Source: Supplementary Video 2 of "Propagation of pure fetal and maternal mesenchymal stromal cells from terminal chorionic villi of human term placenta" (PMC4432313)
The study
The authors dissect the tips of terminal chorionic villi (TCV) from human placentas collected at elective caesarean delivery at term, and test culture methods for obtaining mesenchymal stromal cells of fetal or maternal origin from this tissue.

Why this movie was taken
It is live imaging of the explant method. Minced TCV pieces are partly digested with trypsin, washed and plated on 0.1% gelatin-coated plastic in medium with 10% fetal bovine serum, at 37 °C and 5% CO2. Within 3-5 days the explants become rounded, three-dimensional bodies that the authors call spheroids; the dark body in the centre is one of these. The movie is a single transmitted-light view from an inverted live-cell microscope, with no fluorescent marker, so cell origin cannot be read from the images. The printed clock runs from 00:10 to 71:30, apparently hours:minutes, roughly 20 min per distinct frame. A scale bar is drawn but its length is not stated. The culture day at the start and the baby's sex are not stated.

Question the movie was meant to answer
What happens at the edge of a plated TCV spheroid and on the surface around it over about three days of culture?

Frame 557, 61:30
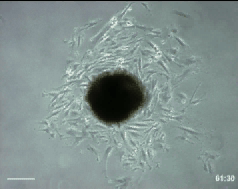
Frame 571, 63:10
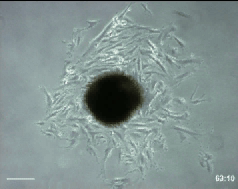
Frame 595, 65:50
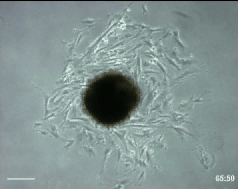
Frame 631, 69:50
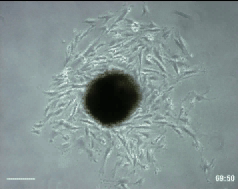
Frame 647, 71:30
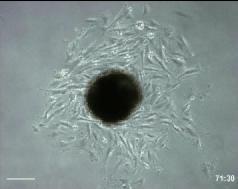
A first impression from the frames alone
Spheroid shifts toward a flank where straight processes meet its edge. Seen: the spheroid moves slightly away from its former corner between about 60:10 and 65:50, then largely stops. Surrounding cells move less. From 63:10 onward, straight, fine spindles or processes meet the tissue edge on the flank it moves toward, some nearly perpendicular to it, and several remain at 69:50. Earlier notes proposed pulling but did not name the candidate cables. Inference: attached outgrowth cells may together pull their parent tissue, and the brief movement could mean that an anchor on the other side let go. Passive rolling, or the tissue moving over cells already there, could look similar.

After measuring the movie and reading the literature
Plated placental tissue ball shifts slightly late on
Late in one film a ball of placental tissue slides and turns slightly among the cells that grew out of it, but over a third of the apparent movement is the whole picture drifting, and the straight cells said to pull it show no measurable link to where it goes.

The pulling idea came out negative: over 52 steps of the movie, the side with more straight, edge-on cells does not predict where the explant goes, before or during a step, while an injected signal was found. The slide itself is partly real, but it is one event in one of two explants.

The movie follows a dark placental villus explant inside a halo of spindle cells. Its silhouette centre moves 6.2 px between frames 545 and 593 (about 60-65 h), whatever threshold is used. The obvious fixed marks are useless, since the streak and ring sit at the same pixels in the paper's other movie and belong to the optics. With the outgrown cells as reference, the field itself moves about (-2.1,+1.35) px, by similar amounts near and far from the tissue out to 85 px, as picture or plate drift would give. About 3.7 px remain, 7% of the diameter. At the best alignment, 1 of 13 separate windows of this length reaches 3 px; at another alignment the event is split and none does. Video 1 has 0 of 15, with moves up to 2.9 px.

The shape shows what kind of move it is. After correction the right corner retracts about 5 px and the left edge advances about 1.6; toward the lower left the front gains about 3.3 and the rear loses 4.5. A bright patch inside turns by 6 degrees, 11 by frame 617. So the tissue withdraws a corner, rounds up, slides and turns slightly. Loss of hold under general tension is my leading inference. Rolling or settling of a compacting body is close behind, and some parallax cannot be ruled out because the spheroid tends to move 1.2-1.6 times as far as the field throughout.

The left-flank processes rise modestly before and early in the shift, but that level is reached in 30% of windows of the movie. The sector it heads into shows no rise, the signal is lowest while the new position is held, and it is highest when the explant moves back to the right. Long spindles are clearest after the move; short ones were present before.

The paper uses the movies only to show cells migrating out; its text, Figs 2-4 and Supplementary Fig. S8 report no explant movement. The nearest paper I opened describes substrate-attached fibroblasts translating and rotating aggregates. What is left as new is one small step of a native villus explant, cause untested. Plate-fixed beads, cutting or myosin inhibition would be needed.

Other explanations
1. Pull by the straight left-flank processes, as proposed: about 10%. For: left-sector signal rises from 2.2 to 3.7 before onset and 5.0 in the first half. Against: no directional correlation in 52 steps although the control was found; pre-shift level is common (30% of windows); no rise in the lower-left sector it heads into; highest signal when it moves back right. The test has low resolution and cannot exclude a few unresolved cables.

2. Passive rolling, settling or slow compaction of a tall body: about 30%. For: internal patch turns about 11 degrees by frame 617, area falls 4%, slow rounding over the movie. Against: abrupt onset, directional rear retraction.

3. Entirely drift, focus or parallax: about 10%. For: field drifts with it and partly reverses; spheroid and field steps correlate 0.53-0.71 over the movie with slope 1.2-1.6, which allows undercorrection or silhouette shift of a tall body. Against: shape change and unequal edges. It is a real part of the raw motion.

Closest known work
PMC13248798 (opened at matching passages), nearest: substrate-attached fibroblasts drive translation and rotation of cell-microgel aggregates by adhesion and contractility. Same: attached stromal-type cells and an aggregate that shifts and turns. Different: assembling microgel aggregates. Left as new: only that one native villus explant with established outgrowth makes a small step; cause not shown.

PMC11285874 (opened at matching passages): monolayer spreading from adherent aggregates with retrograde and bulk flows. Same: aggregate coupled to outgrowth. Different: micropatterned soft gels; no explant shift in the passages read.

PMC6304987 (could not be opened): known only by its title in the reference list of a check, 'Spontaneous migration of cellular aggregates from giant keratocytes to running spheroids'. A lead.

PMC7192581 (not opened, list): collective contractile forces of spheroids in collagen.

PMC4432313, source (opened): outgrowth only.

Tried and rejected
Streak and ring as plate marks: same pixels in both movies, rejected. Single-template tracking of streak, ring and floating bead: boxes missed or lost lock. Whole-ring frame-to-frame correlation gives drift (-1.5,+1.6), stride block matching (-2.1,+1.35); the latter was used because it passed a synthetic test, so the residual is 3.7 px by one method and about 4.2 px by the other. Directional link between radial processes and motion: tested, null.

